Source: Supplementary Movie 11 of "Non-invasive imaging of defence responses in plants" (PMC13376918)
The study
The authors engineer plants that glow by themselves, using the fungal bioluminescence pathway, so that light reports activity of the defence hormones salicylic acid or jasmonic acid. They film the plants with consumer cameras during development, wounding, infection and pest attack.

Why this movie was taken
It is one of a set comparing reporter lines after pricking with plain needles, pricking with needles dipped in whitefly extract, or live whitefly infestation. Here a leaf of a 4-week-old Nicotiana benthamiana plant was pricked with needles dipped in extract of homogenised greenhouse whiteflies, to imitate bites. Luciferase is driven by the salicylic-acid-responsive WRKY70 promoter; the other pathway genes are always on. Single panel, no added substrate. False colour shows light intensity (bar 0 to 1008, dark blue low, white high; units not given). 30 s exposures every 30 min for about 7 days; printed clock 0 to 165 hours. No scale bar; prick sites are not marked.

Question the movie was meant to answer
Does light from the salicylic acid reporter change after pricking with whitefly extract, and if so where, when and for how long?

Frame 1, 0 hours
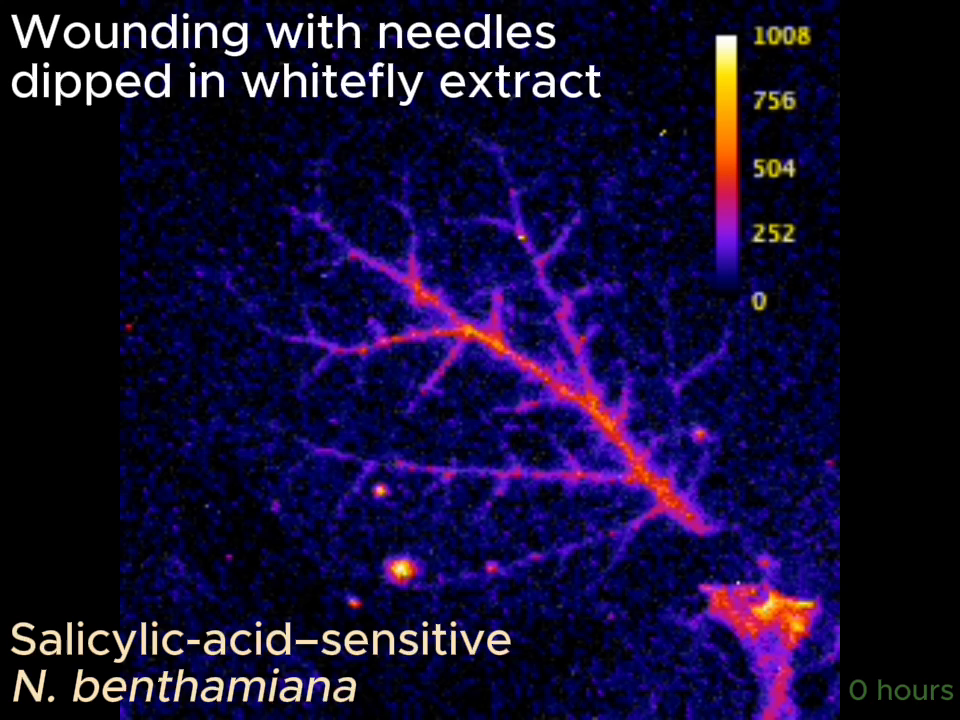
A detached-looking but probably still attached *N. benthamiana* leaf is making its own light from the fungal pathway. Its always-on enzymes convert caffeic acid, a phenylpropanoid intermediate, into hispidin and then luciferin, and luciferase oxidises the luciferin to emit light. Only luciferase is under the WRKY70 promoter. In Arabidopsis, WRKY genes including WRKY70 are regulated through NPR1, the master regulator of salicylic acid immunity (PMC7151572), so a local rise in light should report a salicylic acid response, provided luciferin supply keeps up. Needles mimic the puncture, while the extract adds insect molecules, and probably microbial ones, that cells may recognise. Whiteflies themselves feed from phloem, and in tobacco their feeding raises the same WRKY genes that salicylic acid does (PMC7824566).

At 0 hours the vasculature dominates: the midrib and larger lateral veins glow at mid-scale, fading into the finer branches, while the blade between them is near background. Lignifying veins may hold more caffeic acid, but in the companion leaf with constitutive luciferase the major veins are only about 1.6 times brighter than the blade, against roughly ten times here. Higher basal WRKY70 activity in vein cells is therefore the likelier reason. Stem or petiole tissue beyond the leaf base also glows strongly. A few discrete spots already shine in the blade, one near the top of the scale. They could be fresh pricks or older lesions; new luciferase needs transcription and translation, so this frame alone cannot establish an induced response.

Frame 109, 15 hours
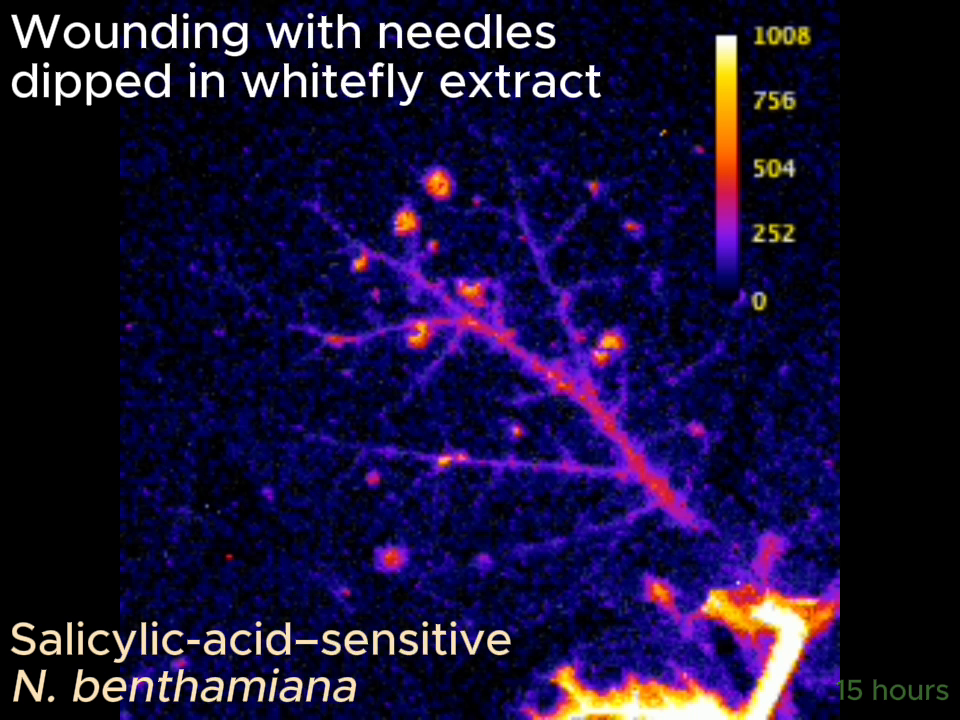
Cells around discrete points have switched on a local response, most likely at the prick sites. Most lie in the distal half of the blade, but one of the earliest and brightest sits on a basal lateral vein. Nothing distinct shows in the distal blade early on; faint foci appear by about 7 to 9 hours, are clear by about 12, and reach roughly 500 to 750 units by 15 to 19. That lag suits salicylic acid build-up followed by WRKY70-driven luciferase synthesis. Some foci are crescent-shaped, probably living cells bordering punctured tissue.

The response stays confined to these foci: the midrib and veins dim slightly over the same period. In the companion leaf with constitutive luciferase, extract pricks stay dark with only faintly brighter rims and the blade gains less than a fifth, so wound-raised luciferin alone is unlikely to make foci this strong. The brightest spot present at 0 hours also fades, so it was probably an older lesion.

Stem or petiole tissue brightens to the top of the scale, and a leafy organ that rises into view below it saturates too, while a small organ beside the stem also lights up. This could be systemic signalling, but growth, young-tissue metabolism, posture or daily rhythm are equally plausible.

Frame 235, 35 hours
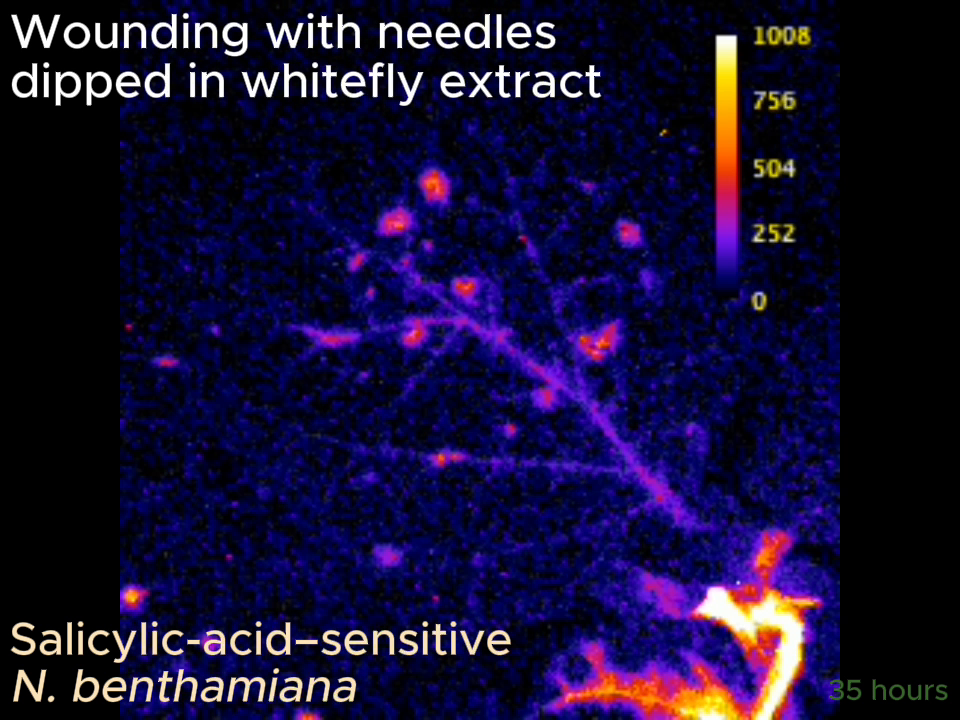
The wound-site response is past its peak but persists: most foci in the distal blade decline gradually from roughly 500–750 units to about 350–470, still well above the surrounding blade. Salicylic acid may be getting inactivated, for example by glycosylation, so that WRKY70 drive falls and existing luciferase is lost. The midrib dims too, by about a third, whereas the companion constitutive leaf loses only about a tenth over these hours. Falling luciferin supply is therefore probably a minor part of the decline.

The foci also keep different schedules. One near the distal margin strengthens until about 26 hours while its neighbours weaken, and the paired focus near the midrib broadens into an irregular patch, probably as bordering cells join the response. A new focus appears beside the midrib only at the end, too late for a simple synchronous prick response. Another enters view from about 28 hours beyond the blade margin on the tip side and reaches about 600 units; it probably lies on a neighbouring leaf, so wound-like foci are not limited to the pricked blade.

Near the stem, one small organ brightens while its neighbour dims and the lower leafy tissue weakens. These opposite trends favour organ-specific development or metabolism over a uniform systemic signal.

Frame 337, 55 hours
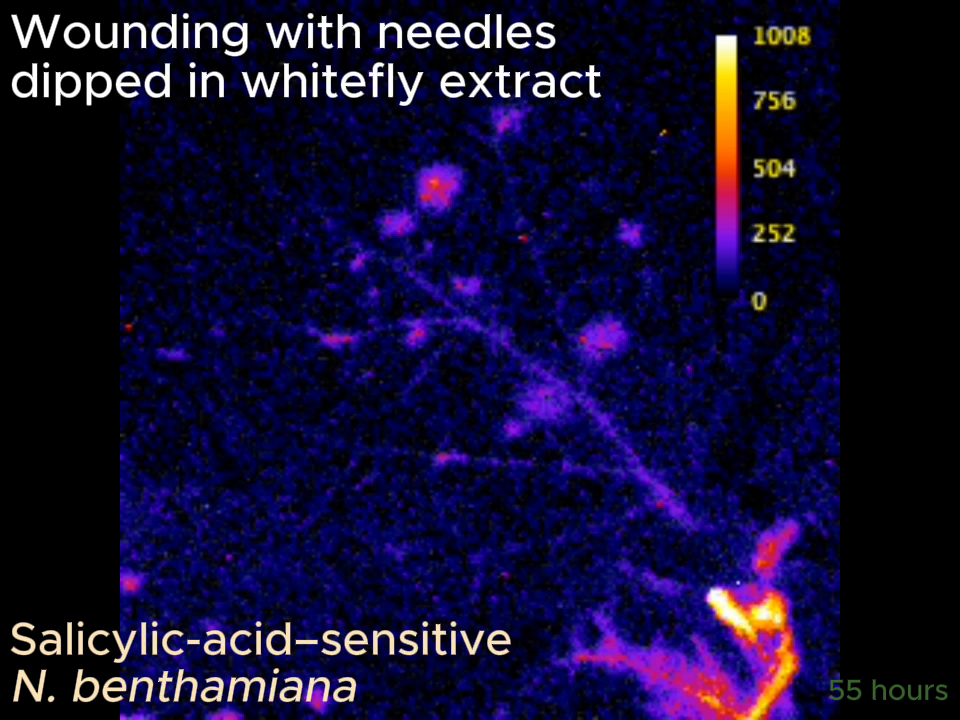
Cells around a few wound sites are still joining the response while most sites wind down. The late focus beside the midrib strengthens to roughly 400–450 units by about 42 hours, then spreads into a wider, dimmer patch of about 200–300. The most distal of the bright foci also widens but keeps a brighter core, and the paired focus near the midrib fills into a diffuse patch. Another focus emerges farther out in the blade between about 43 and 47 hours.

This widening suggests that salicylic acid or an upstream signal recruits neighbouring cells while output from the first responders falls. Microbes from the extract multiplying at some punctures could explain both the spread and the late starts, but the movie cannot show them.

Most other foci lose about 40% of their light, whereas the companion constitutive leaf loses only about a fifth, consistent with waning WRKY70 drive on top of a smaller fall in luciferin supply. Veins and the lower leafy tissue dim too, while the stem stays near the top of the scale. The small upright organ near the stem dims by about a quarter, much like the veins, and extends slightly, probably by growth.

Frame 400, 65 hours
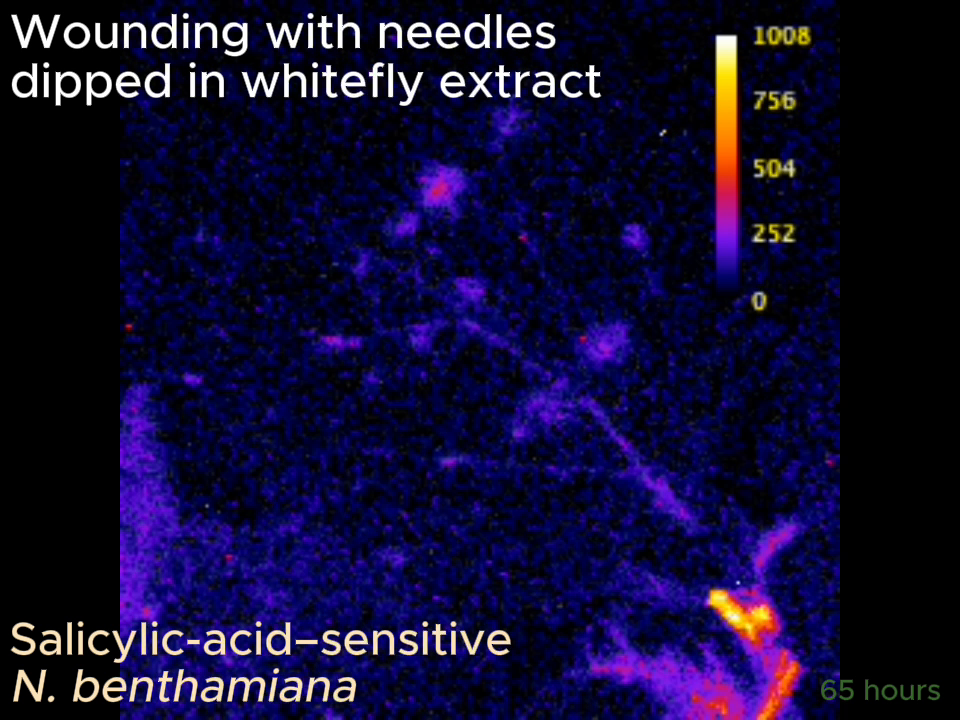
Cells at the wound sites are now mostly winding down their response. No clear new focus appears, and the recruitment seen up to 55 hours does not visibly continue. The brightest distal focus keeps a warm core but falls from roughly 400–500 to 300–400 units, and the broad patch beside the midrib thins toward the blade background. Veins, stem and leafy tissue dim too, so waning WRKY70 drive and reduced luciferin supply remain hard to separate.

A different tissue does the opposite: beyond the tip side of the pricked leaf, a broad, veinless glow builds gradually to about 200 units at the edge of view. Its diffuse form is unlike a puncture response. Nearby spots drift while the main foci barely move, so this is probably another leaf, or a drooping margin, moving into view. Real induction, such as salicylic acid rising in an ageing blade, is possible but unproven.

The small upright organ, earlier holding its light, now dims and looks narrower, probably as it changes posture.

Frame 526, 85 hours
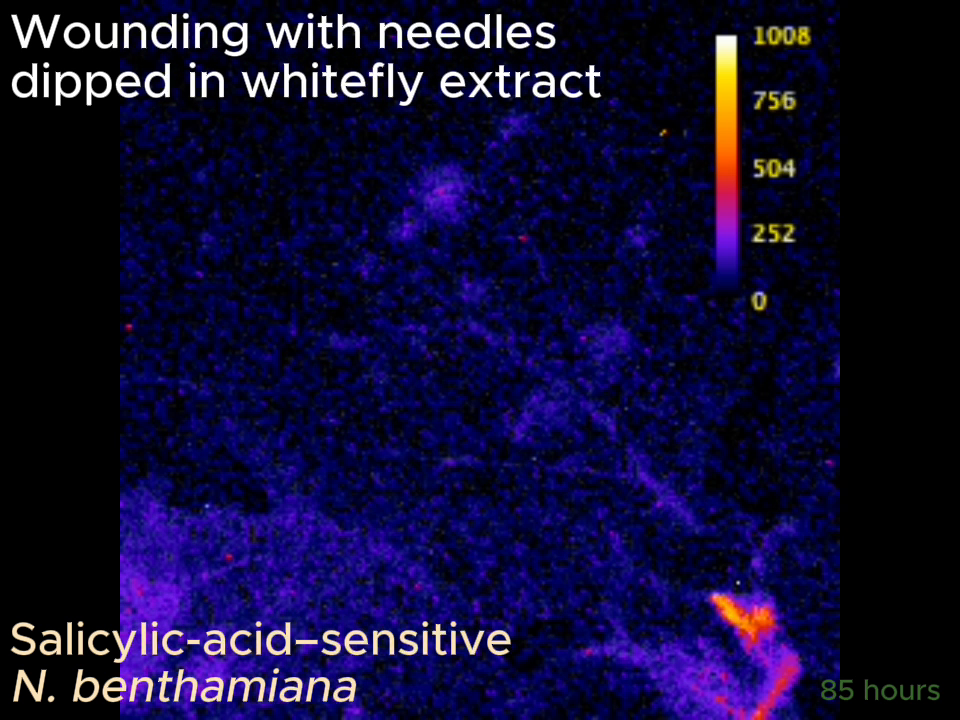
The wound-site cells are nearing the end of their response, more than three days after pricking. The brightest distal focus loses its warm core, falling from roughly 300–400 to about 200–250 units, mostly by 75 hours, then changes little. The other foci sink toward the blade background without spreading, so neighbouring cells are no longer visibly being recruited. The midrib also dims, and the bright organ near the stem falls from near the top of the scale to about 600–700. Lower luciferin supply therefore probably still adds to fading WRKY70 drive.

The glow beyond the leaf tip now looks more like moving leaves than induction. The edge patch withdraws by about 75 hours and returns lower down by 85, while a broad sheet with a defined, margin-like border becomes clearer beside it. The small upright organ nearly vanishes and faintly reappears on a similar schedule. Daily leaf movement could explain both, though a rhythm in light output remains possible.

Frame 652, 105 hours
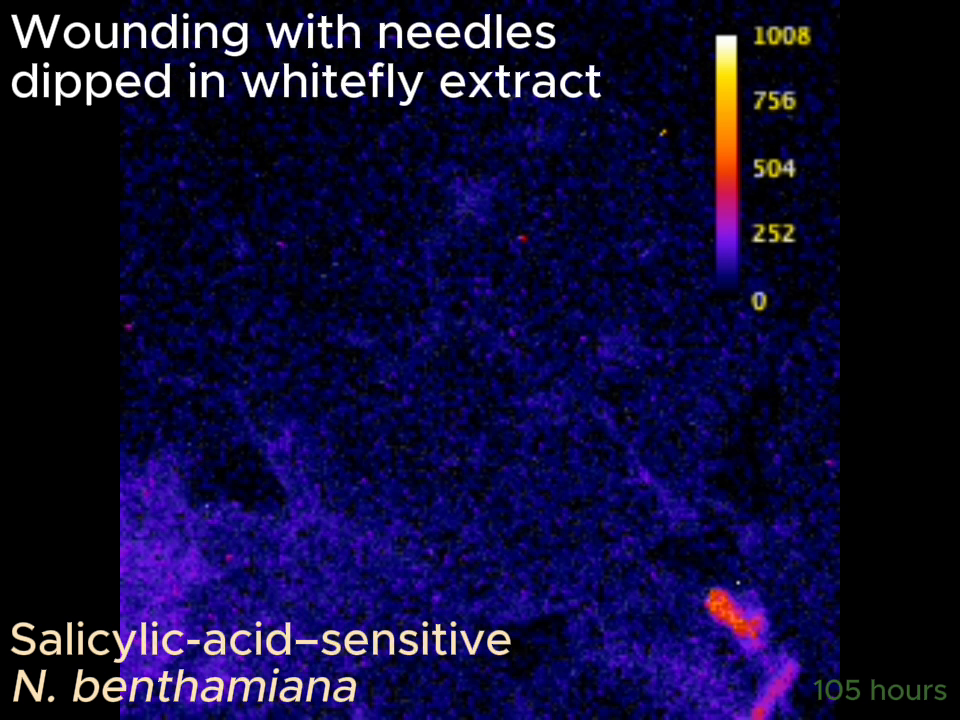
The wound sites have almost stopped glowing, a little over four days after pricking. The most persistent distal focus falls from about 200 units to a faint haze only just above the blade, and the patches beside the midrib nearly merge with it. At 85 hours that focus outshone the midrib; now the two look similar. The companion constitutive leaf loses about 40% of its light over the same hours, so a fall in luciferin supply, or another decline in the plants themselves, could account for much of the fading. Waning WRKY70 drive may add to it, but the movie cannot divide the two, and responding cells need not have died. General dimming continues: the bright organ near the stem drops from about 600-700 to 450-550 units, and the stem and nearby leafy tissue weaken.

The fading distal focus also shifts gradually toward the petiole while the basal midrib stays in place, probably because the blade is bending. Beyond the leaf tip, a pointed lobe and dark gap emerge by 90 hours and persist, strengthening the case for a neighbouring leaf. Its edge patch brightens briefly around 90 hours, which posture could explain without induction.

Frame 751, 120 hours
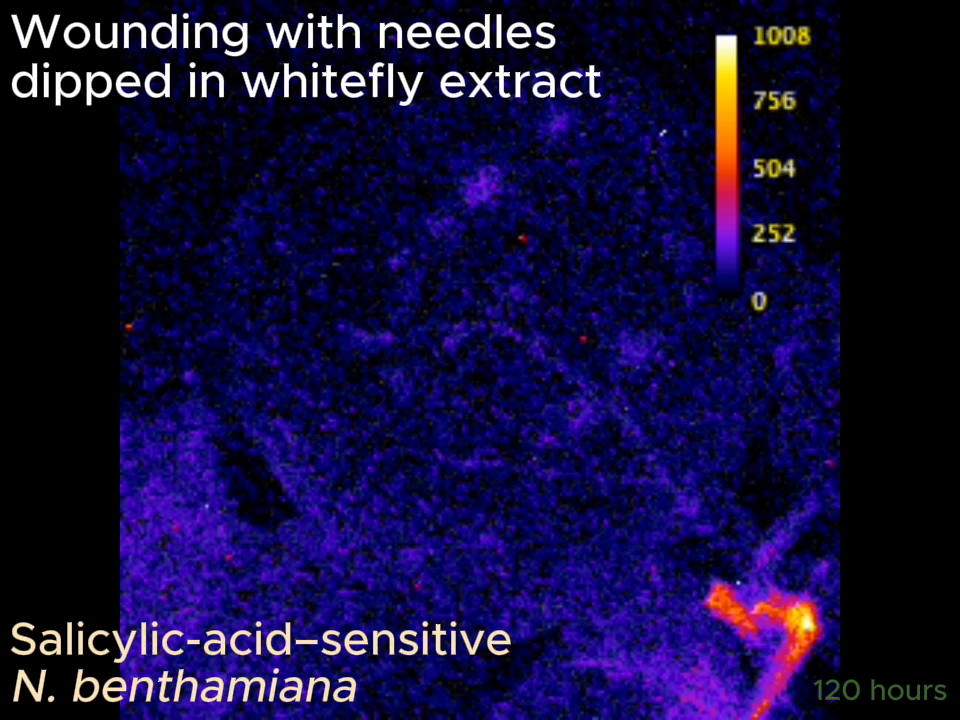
The plant brightens across several tissues, ending days of decline. Until about 118 hours the veins and old wound foci nearly disappear. From then the blade, vein segments and old distal focus recover gradually over about eight hours, the focus reaching roughly 200 units, with another patch farther out. A gradual shared rise favours a common change, such as renewed caffeic acid and luciferin supply, a daily crest, or altered physiology after watering or handling, over fresh wound-site induction. The companion constitutive leaf also turns upward from about 117 hours and the live-whitefly leaf from about 119, but the constitutive blade gains only some 15%. Supply alone may therefore be too small a change, and a better leaf angle or renewed WRKY70 drive may contribute.

The stem behaves differently. The curved junction joining two previously separate lit pieces appears, with the upright organ, within about an hour near 122 hours, reaching about 850–950 units. That is too abrupt for new luciferase and looks like tissue being uncovered, probably as a leaf shifts. The neighbouring leaf does not brighten, so the change is not uniform.

The old focus again exceeds the midrib, so some responding cells probably survive with luciferase still present.

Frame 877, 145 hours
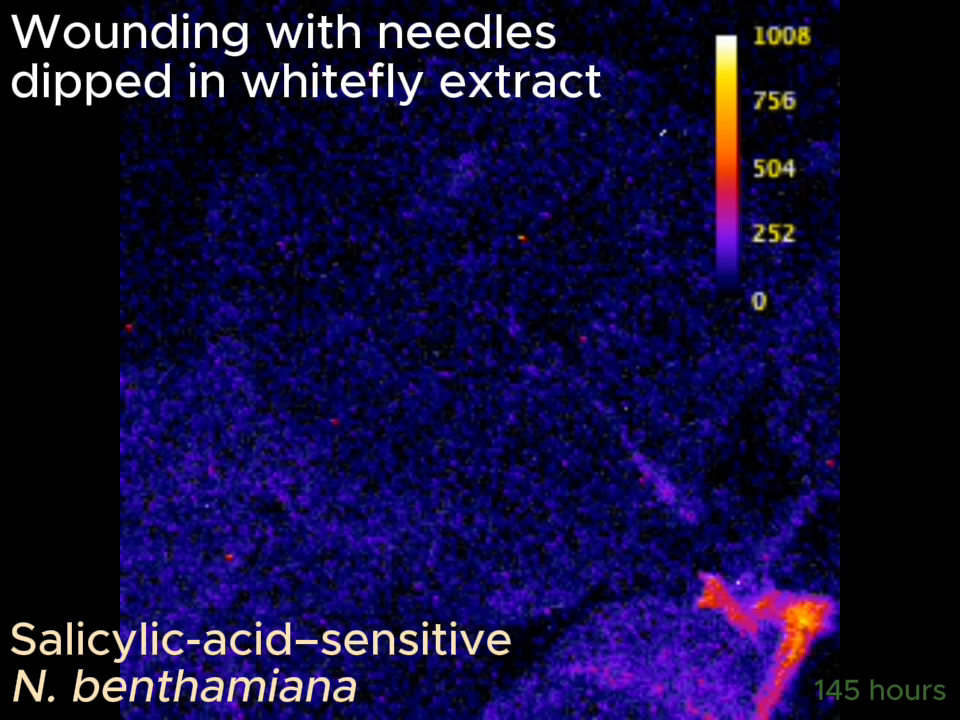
The plant's late brightening proves temporary, and the old wound sites lose it faster than the stem does. The distal focus holds near 200 units to about 137 hours, then sinks to a haze near 130 by 145, barely above the blade, while the patch farther out disappears. The stem junction stays above 900 until about 135 hours and falls only to roughly 650–750. The blade dims from about 138 hours, and the companion constitutive leaf begins to lose light at nearly the same time, so a passing rise in luciferin supply or plant condition fits better than renewed salicylic acid signalling at the wounds.

The basal midrib goes the other way: within about two hours near 138 it brightens by roughly half, without narrowing, to about 200 units, and now outshines the focus. So abrupt a gain while the blade dims probably comes from leaf tilt or uncovering, so the reversed order does not by itself show that luciferase has been lost at the wound.

The dark gap by the neighbouring leaf closes gradually, and a leaf beneath the stem shows a clearer rounded margin. Growth or changing posture probably explains both; the neighbour's own glow weakens, giving no sign of spreading defence.

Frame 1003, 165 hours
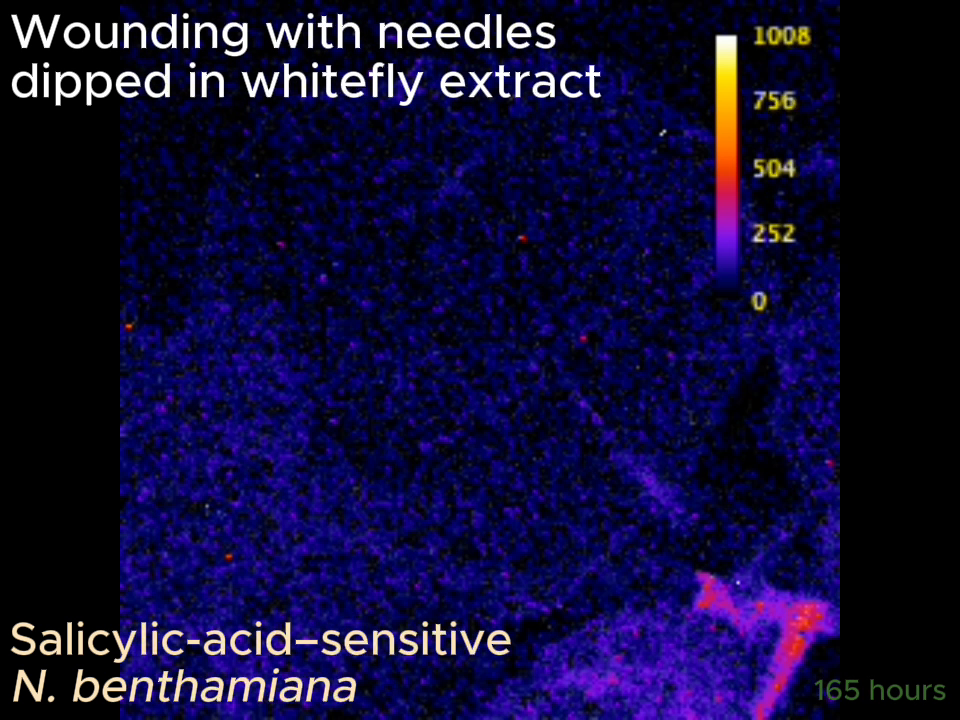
The wound-site cells have finished their visible response, about a week after pricking. The distal focus fades from a faint haze into the blade background, with no new focus appearing. WRKY70-driven luciferase has probably been lost there, though low luciferin supply may hide any remainder: the companion constitutive leaf now emits only about a fifth of its starting light. The isolated points still shining stay fixed while leaves move, so they are detector artefacts rather than responding cells.

The stem junction keeps declining, from about 600–750 to 400–500 units, extending the slow loss that followed the late brightening. The leaf beneath it roughly holds its glow, so tissues still differ in luciferin supply or basal promoter activity. The midrib holds until about 163 hours, then dims slightly, perhaps with changing leaf tilt. The neighbouring leaf's patch becomes more compact around 155 hours and fades by 165, again without wound-like foci.

Overall, the clearest response was local, beginning at about 7–9 hours, mostly strongest at 15–20 and waning over days. The companion plain-needle leaf shows only a few small spots, none above about 400 units, so the extract probably strengthens the response; with one leaf of each and different starting glow, that remains provisional.

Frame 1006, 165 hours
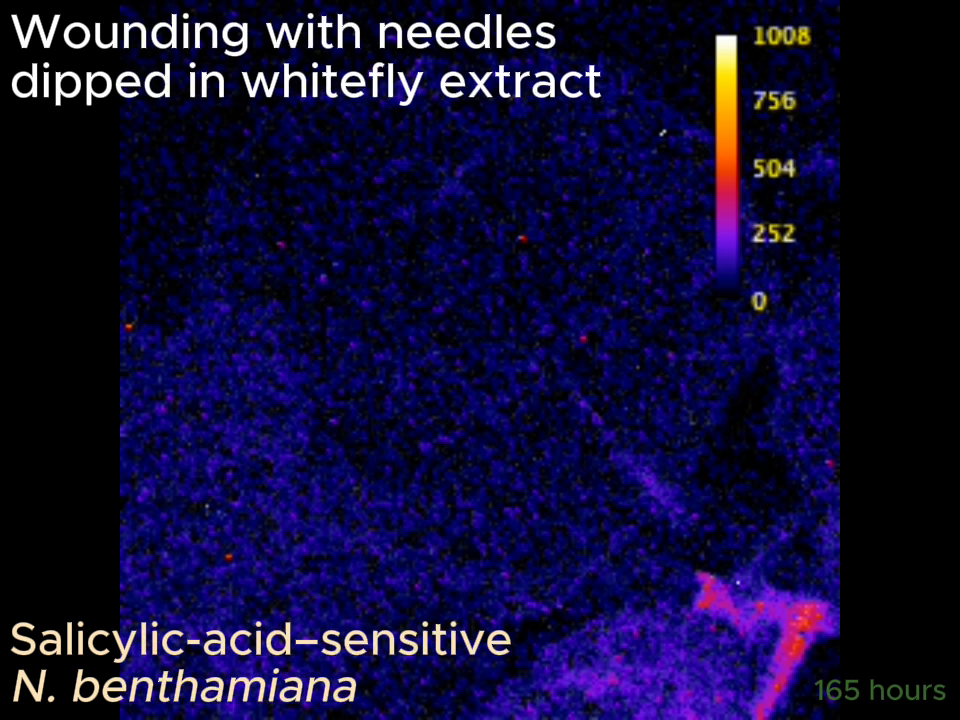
The plant shows no new behaviour here. This is one further exposure, half an hour after the last: the background grain is new, but the stem junction still emits about 400–500 units and the leaf beneath it glows weakly. Half an hour without change is too short to show that the tissues have reached a steady state.

The final state therefore stands. Cells at the old wound sites cannot be told apart from the surrounding blade. The fungal pathway still works in the stem and the leaf beneath it, but that does not show that the pricked blade has enough luciferin to reveal any luciferase left there. The wound-site salicylic acid response has ended as far as this reporter can detect; whether WRKY70 activity has fully returned to its starting level remains open.

